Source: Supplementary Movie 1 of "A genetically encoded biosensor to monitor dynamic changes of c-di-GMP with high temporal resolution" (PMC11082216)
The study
The authors built fluorescent sensors for the bacterial second messenger c-di-GMP and tested them in purified form and in single living bacteria, including Caulobacter crescentus, which divides into a motile swarmer cell and a stalked cell.

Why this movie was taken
To test the sensor cdGreen2 with frequent imaging. C. crescentus NA1000 (wild type) carries a plasmid encoding cdGreen2 and a reference red protein, mScarlet-I; cells grow on an agarose pad at 30 °C. Right: phase contrast. Left: overlay of cdGreen2 (yellow; excited in the FITC channel, brighter when c-di-GMP is higher), mScarlet-I (magenta; does not respond to c-di-GMP, used as the expression reference) and phase contrast (cyan). Overlay colour therefore depends on all three signals. Images every 20 s for nearly 3 h; clock printed at top right (h:min:s). Scale bar 5 µm. Some consecutive frames in this file may be duplicates.

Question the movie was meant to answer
Does the c-di-GMP signal differ between cells or change within a cell as cells grow and divide, and how does the signal behave under frequent imaging?

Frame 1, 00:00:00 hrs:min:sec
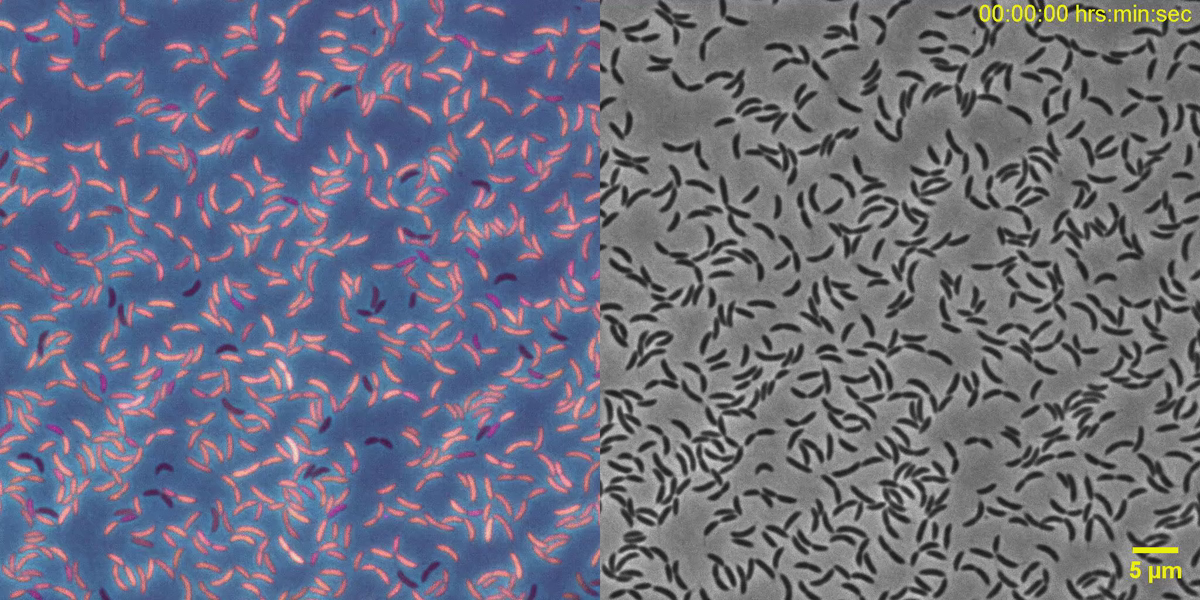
Caulobacter crescentus divides into two unlike daughters: a stalked cell that re-enters the replication cycle at once, and a swarmer that swims and delays replication. Other work shows that c-di-GMP helps set these fates. In the stalked cell, DivJ keeps the diguanylate cyclase PleD active; in the swarmer, PleC keeps PleD inactive and the phosphodiesterase PdeA degrades c-di-GMP. The level later rises, promoting flagellum loss, stalk formation and CtrA inactivation, which frees replication. cdGreen2 should report these swings cell by cell, with mScarlet-I showing how much reporter each cell carries.

At the start, the population is unsynchronised, with short cells beside long curved ones, some probably predivisional. Most cells show strong cdGreen2 together with mScarlet-I, suggesting high c-di-GMP. A minority, often short, keep mScarlet-I but show little cdGreen2, so they are not simply lacking reporter; they are probably young swarmers. Several lie end to end with a cdGreen2-bright partner, as expected if sisters have just partitioned unequally, though one frame cannot prove kinship. Scattered cells lack both signals yet look normal in phase contrast; they probably lost or do not express the plasmid, so their c-di-GMP cannot be read. Following individual cells will test whether low-cdGreen2 cells switch to high and whether division regenerates them.

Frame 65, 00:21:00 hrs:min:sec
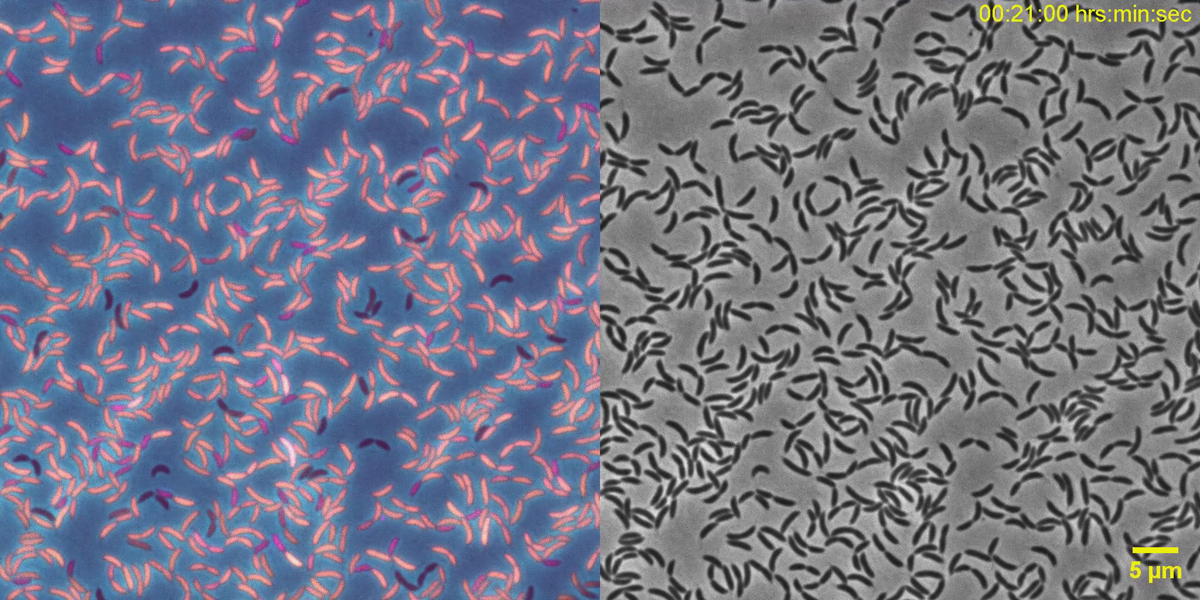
The low-c-di-GMP state proves transient, and division regenerates it. Nearly all cells that began with little cdGreen2 brighten within about 16 minutes. New low cells arise as one half, usually the shorter, of a cell that is already pinching in phase contrast, while its partner half stays bright. One strongly expressing cell, deeply constricted but bright in both halves at 0:00, is losing cdGreen2 only in its smaller half at 21:00. mScarlet-I persists in these halves, so the sensor itself is not being lost.

From other work, swarmers are born with low c-di-GMP because PleC keeps PleD inactive and PdeA degrades the messenger; later PdeA is removed and PleD is activated (PMC7010744). The drop here probably begins once a closing septum separates the swarmer half from DivJ, but none of these proteins is seen.

Low cells roughly double, from about 27 at 0:00 to about 60 near 13 minutes, then fall to about 40 by 21:00. This may reflect a partly synchronous wave of divisions or a response to mounting. Reversibility argues against bleaching as the cause. Cells lacking both signals gain neither, yet one nearly unlabelled cell pinches at its middle, so missing signal need not mean arrest.

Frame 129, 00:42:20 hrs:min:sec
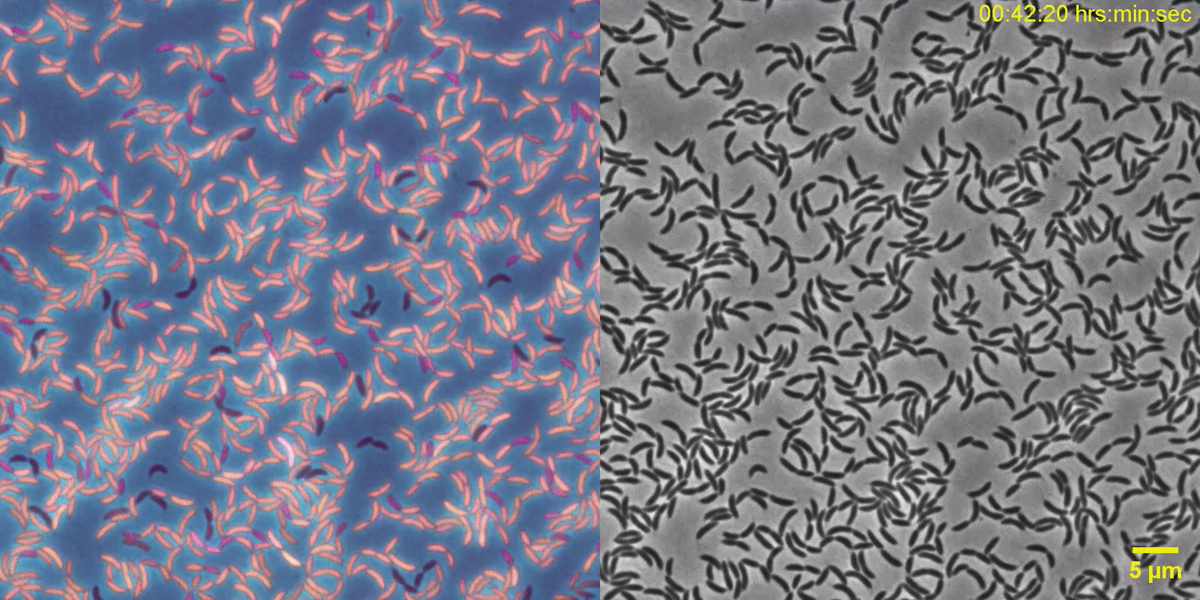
Single cells keep passing through the low c-di-GMP state on their own schedules. The strongly expressing pair shows it most clearly: these sisters were halves of one constricted cell at 0:00, and the smaller has little cdGreen2 from about 22 to 37 minutes, swinging free of its partner while low, and is bright by 42:20. Its equally mScarlet-I-rich sister, probably the stalked one, stays bright throughout. Ample reporter therefore does not prevent the dip, and the signal falls before the daughters visibly part, which fits separation of their cytoplasms as the trigger.

A cluster of low cells nearby mostly recovers by about 28:00 as new low cells appear elsewhere, so they remain a minority of about 40 to 50. Adjacent cells switch at different times, pointing to each cell's own cycle rather than a shared illumination or medium effect.

Bright cells bordering open space have gained nearly a tenth in cdGreen2 since 0:00 while their mScarlet-I is essentially unchanged, so bleaching is not needed to explain the slight drift so far; more sensor, its maturation or somewhat higher c-di-GMP could. Some cells with weak mScarlet-I and almost no cdGreen2 pinch between about 30 and 42 minutes, so they are growing without functional reporter, probably after plasmid loss.

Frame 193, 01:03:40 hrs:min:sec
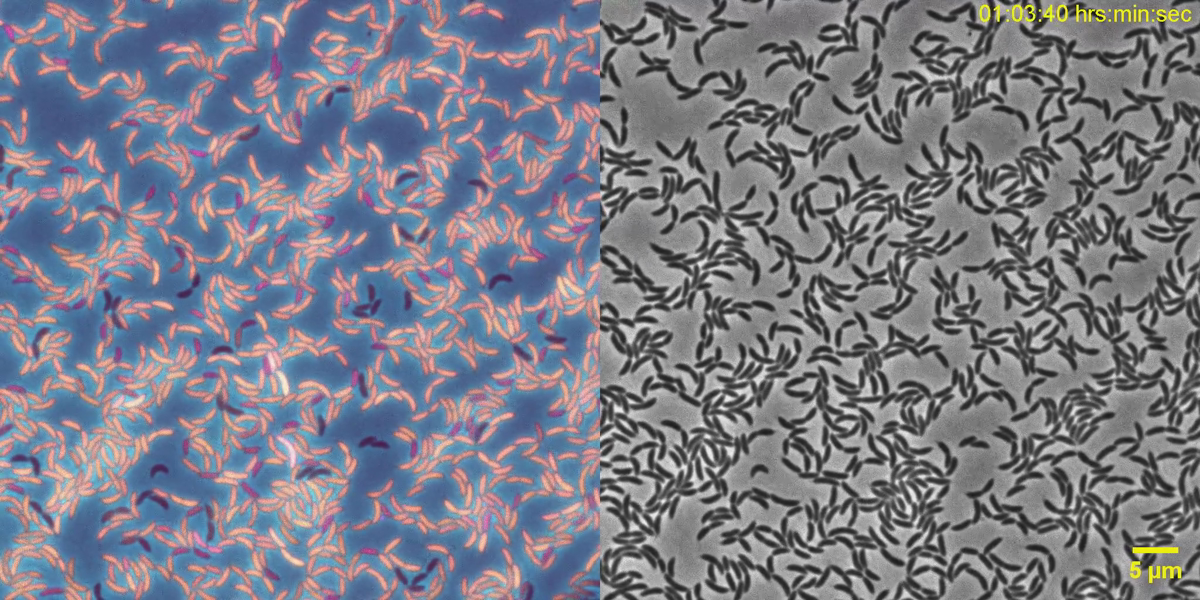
The field keeps regenerating low-c-di-GMP cells as it grows. Two neighbouring low cells present at 42:20 are cdGreen2-bright by about 49:20, while new short low cells appear elsewhere from about 53:00. One of these, beside a cell lacking both signals, is still low at 1:03:40, a phase of at least 10 minutes that fits the earlier episodes. Next to the strongly expressing group, an ordinarily expressing cell pinches in two by about 0:50, and the half touching the group is low from about 0:55 while the other half stays bright. Neither of the strongly expressing sisters dips here. Low cells stay a scattered minority, as expected if each new swarmer enters this state after an unsynchronised division.

Expressing cells now pack more tightly, so growth and division continue under frequent imaging. Cells lacking both signals differ from one another: several solitary ones hardly change in size or number, while a weakly mScarlet-I-labelled one has divided into two beside its expressing neighbours. The first may be arrested or sick, the second probably plasmid-free but growing.

Low cells carry as much mScarlet-I as at the start, and bright cells near open space have lost almost none. The drift is therefore mainly a rise in cdGreen2, about a sixth since 0:00.

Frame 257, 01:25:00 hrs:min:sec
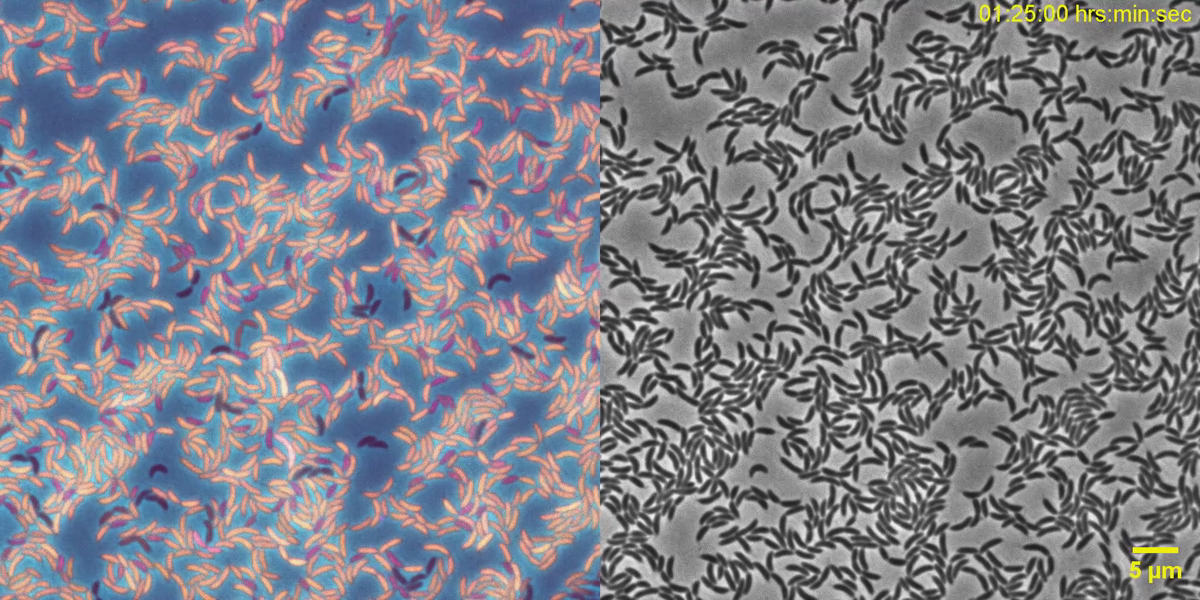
Individual cells continue to leave the low-c-di-GMP state as newborn cells enter it, so the signal cycles within lineages even though the population stays mostly high. The low cell touching the strongly expressing group regains cdGreen2 by about 1:08, and the strongly expressing stalked cell stays bright while it elongates. Another low cell, which had dimmed at about 0:53, recovers by 1:06, a phase of roughly 13 minutes. New short low cells appear faster than before, and their number rises from about 50 to nearly 80, including two side by side from about 1:18 that are still low at 1:25:00. Such neighbours may be swarmers from related mothers that divided almost together, but their kinship is not traced here.

Expressing cells crowd further into the gaps, so the switch keeps running in a growing field after more than an hour of imaging. Beside the cell that recovered at 1:06, a single cell lacking both signals pinches into two by about 1:15, showing that absence of reporter does not itself stop division. Others stand still: a solitary curved one keeps its size, and a neighbouring pair lengthens slowly without dividing.

Bright cells near open space now show about a quarter more cdGreen2 than at 0:00 and about a tenth less mScarlet-I, so both contribute to the drift, cdGreen2 the more.

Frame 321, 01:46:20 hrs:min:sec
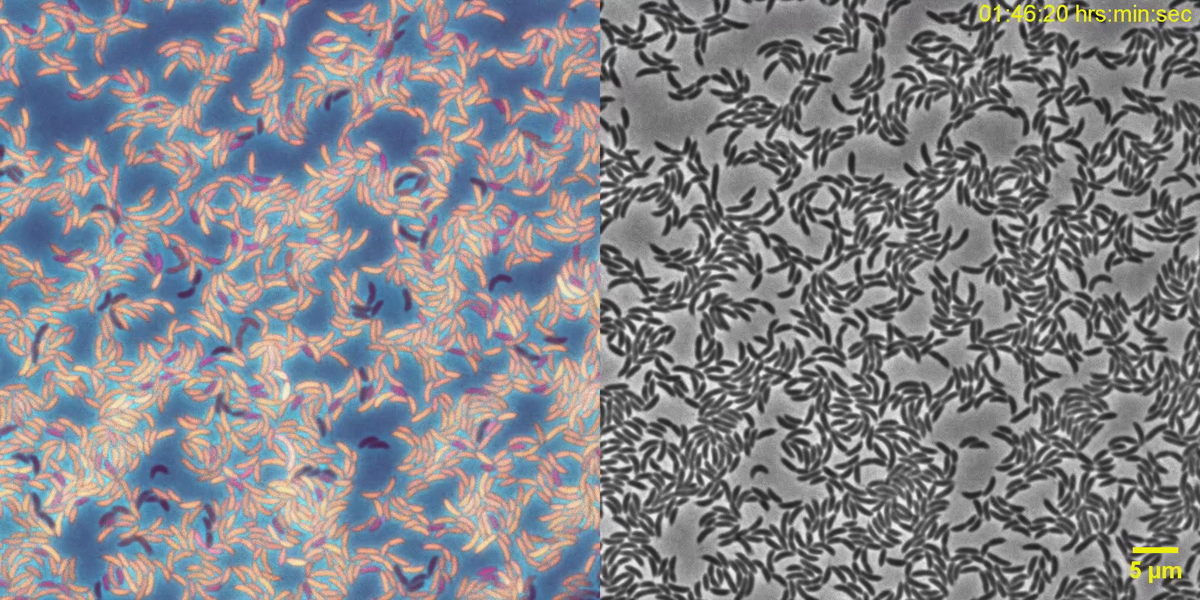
C-di-GMP keeps falling and recovering in individual cells, with no sign that the low state accumulates as the field crowds. In a dense patch, two neighbouring low cells are visible by about 1:32, still low at 1:39:20 and bright by 1:46:20, a duration close to earlier episodes. Low cells number about 80 near 1:33 and about 60 at 1:46:20.

The strongly expressing stalked cell is entering its next division. It pinches from about 1:32 and is deeply constricted by 1:40, yet both halves remain cdGreen2-bright at 1:46:20. Constriction alone therefore does not lower c-di-GMP in the future daughter, as expected if the two cytoplasms must first be separated.

One long, curved cell with little of either reporter also pinches, and one half is losing cdGreen2 at 1:46:20 while mScarlet-I persists there. A weakly labelled cell is therefore best judged against its own sister half, since overall dimness alone does not mark a swarmer.

Expressing cells continue to multiply and close gaps. Among cells lacking cdGreen2, one weakly mScarlet-I-labelled lineage has grown from one cell to at least three, while solitary curved cells stay unchanged. In bright cells near open space cdGreen2 is now nearly a third above its starting level and mScarlet-I about an eighth below, so comparisons between neighbours are safer than the field-wide drift.

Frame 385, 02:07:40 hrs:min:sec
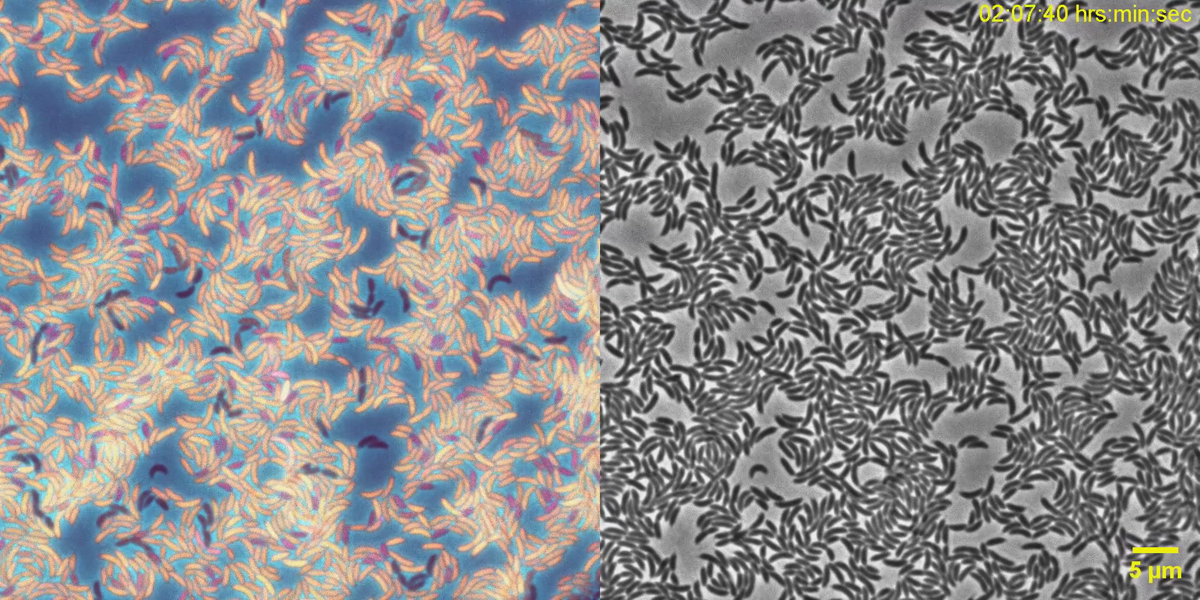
C-di-GMP dips in the strongly expressing lineage again, this time through a visible division. The stalked cell constricted since about 1:36 stays bright in both halves until about 1:50; then one half loses cdGreen2, is low from about 1:56 to 2:04 and has partly recovered by 2:07:40, while the abutting half stays bright throughout. The same stalked cell gave rise to its previous low daughter near 20 minutes, so its low daughters arise roughly 90 minutes apart, a plausible stalked-cell cycle.

Elsewhere, two adjacent low cells present at 1:46:20 stay low until about 1:57 and recover by roughly 2:04, whereas another small group enters the low state from about 1:53 and is still low at 2:07:40. In about 100 episodes followed over the first 1:50, the main fall takes about 4 minutes and the recovery about 2, with around 13 minutes between half-fall and half-recovery. cdGreen2 loses roughly two thirds of its signal while mScarlet-I hardly changes. Recovery is thus abrupt, perhaps because PleD activation and PdeA loss reinforce each other or because the sensor responds steeply.

Expressing cells keep filling gaps, so growth persists beyond two hours of imaging. In a small cluster lacking both signals, one member has pinched at its middle, so at least some of these cells still multiply. The overlay's drift continues, mostly through rising cdGreen2.

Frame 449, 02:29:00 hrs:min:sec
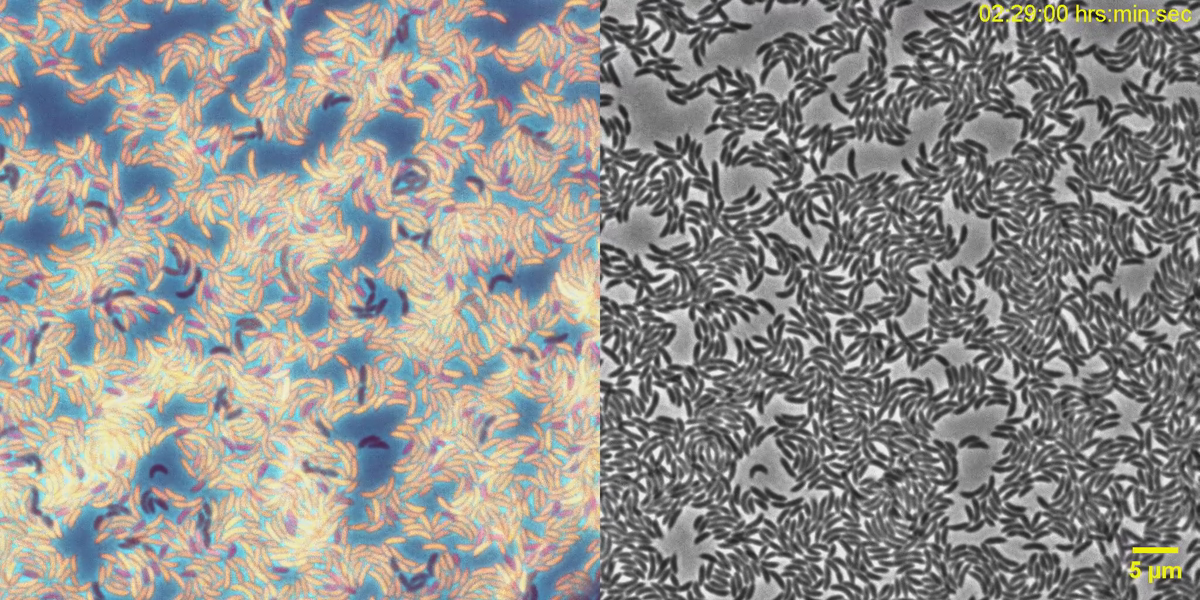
Newborn cells still enter and leave the low-c-di-GMP state as the field closes its remaining gaps. Beside an upright pair of cells lacking both signals, several short cells show little cdGreen2 by about 2:18, some remain low through 2:22 to 2:25, and most match their bright neighbours by 2:29:00. A separate cluster is low from 2:07:40 to about 2:14 and largely recovers by 2:22, so neighbouring patches are still out of step. The strongly expressing daughter that was low around 2:00 is fully bright by 2:14.

Low cells become sparser, from about 65 near 2:10 to about 30 at 2:27. They thin by a similar proportion in the more open and the more crowded half of the field, and those left carry as much mScarlet-I as before, so neither bleaching nor crowding alone readily explains the lull. A partly synchronous gap between rounds of division, or slower division, could, although glow from packed neighbours may still hide some dips. Low cells persisting at 2:29:00 show that the switch has not stopped.

Of the cells lacking both signals, solitary ones remain unchanged even beside open space, so crowding is not what holds them back. One in a nearby cluster, however, completes its pinch into two, so this class contains both growing and arrested cells.

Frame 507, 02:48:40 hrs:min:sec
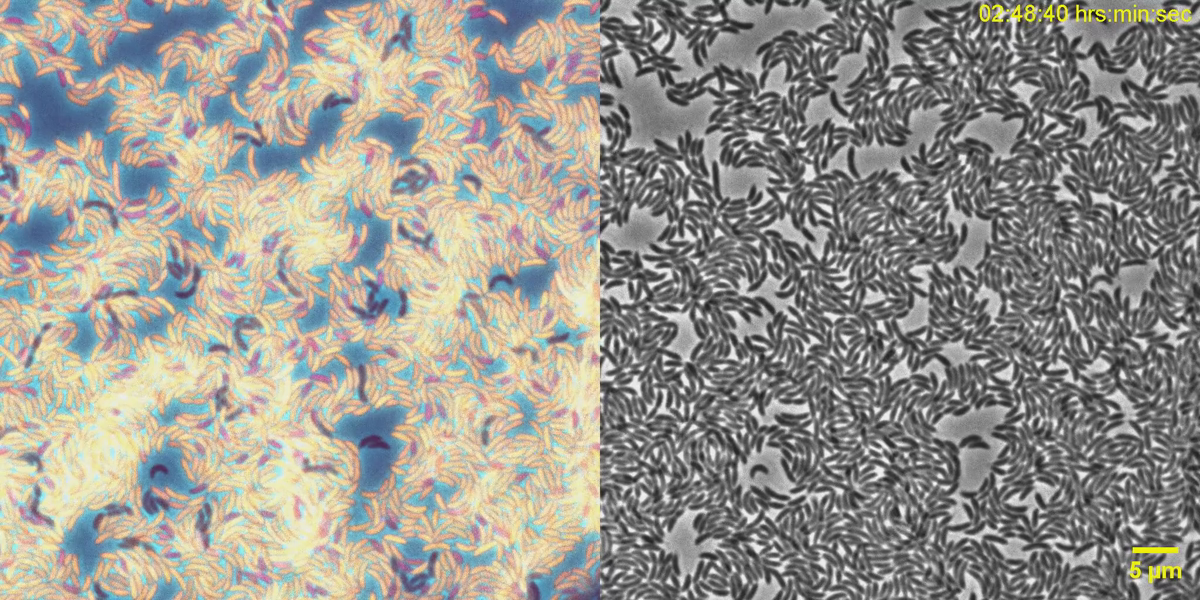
The swarmer-to-stalked c-di-GMP switch is still running near the end of the movie. In a dense patch beside a gap, a low-cdGreen2 cell that was not evident at 2:29:00 stands out by about 2:35 to 2:39, remains low at 2:45 and is much less distinct by 2:48:40, again roughly 10 minutes. Near remaining gaps, other short cells newly show little cdGreen2 but clear mScarlet-I, so fresh reporter-bearing swarmers are probably still being born. Low cells have risen from about 30 to 40 or more, nearly all of the gain in the more open half of the field, so the thinning at 2:27 was a lull, not a lasting decline.

The most crowded patches glow most strongly with cdGreen2. Overlapping light from packed neighbours probably contributes and may hide dips there. It is not the whole explanation: bright cells bordering open space have also gained about 45% in cdGreen2 since 0:00, while their mScarlet-I has fallen by nearly a quarter. More mature sensor or a real rise in c-di-GMP remains possible.

Open space shrinks by about another quarter in this interval, so growth continues. Cells lacking both signals gain neither; the cluster within a gap has more members than at the start, while a solitary curved cell never grew. Frequent imaging has therefore left division and cdGreen2's reversible response working, although absolute levels cannot be compared over time.

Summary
Caulobacter cells repeatedly enter a short low-c-di-GMP state and leave it, each on its own schedule, while most cells stay high. New low cells typically arise as one half, usually the shorter, of a cell already pinching in two; the other half stays bright. Across nearly 900 tracked episodes cdGreen2 stays low for about 11 minutes (middle half 8 to 14). Its main fall takes about 4 minutes and its recovery about 2, with mScarlet-I nearly constant. One strongly expressing stalked cell gives rise to a low daughter near 20 minutes and another near 1:53, roughly 90 minutes apart.

From other work, swarmers start low because PleC keeps PleD inactive and PdeA removes c-di-GMP; PdeA degradation and PleD activation then restore it (PMC7010744). The movie fits this cycle but shows neither those proteins nor stalks. Reporter-bearing cells multiply from scattered cells to near-confluence, still producing low cells at 2:48:40.

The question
Yes: c-di-GMP signal differs between cells and changes within them, in step with division. In the strongly expressing lineage both halves stay bright for about 15 minutes after pinching becomes visible near 1:36, then only one dips, recovering by 2:14. Closure of the septum is the likely trigger but is not itself resolved. Frequent imaging for nearly three hours stops neither growth nor the dips. The overlay drifts: in bright cells beside open space cdGreen2 gains about 45% and mScarlet-I loses nearly a quarter, so bleaching is the smaller part and absolute levels cannot be compared over time. Without an unimaged control, mild phototoxicity remains possible.

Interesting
Cells lacking cdGreen2 are of two kinds. Solitary curved ones keep their size for the whole movie, whereas others divide, and in one dividing line the weak mScarlet-I fades as the cells multiply. Dilution after plasmid loss would explain the second kind; arrest or sickness the first. I am fairly sure of the difference, less of the causes. Plasmid labelling with and without antibiotic would test it.

The low phase is much shorter than the roughly 40 minutes isolated swarmers need to differentiate in rich liquid (PMC10790692). The sensor probably recovers at an early rise in c-di-GMP, before differentiation ends. Imaging a stalk or replication marker with cdGreen2 would show the order.

Low cells come in loose waves, about 60 near 13 minutes, 80 near 1:33 and 30 at 2:27. Partly synchronous division could produce this, but crowding hides some late dips. Confidence is low; lineage tracking in sparser fields would test it.

Strongly expressing cells still dip, so abundant cdGreen2 does not abolish the switch, though binding c-di-GMP could alter its timing. Varying sensor level, with a non-binding mutant, would test this.

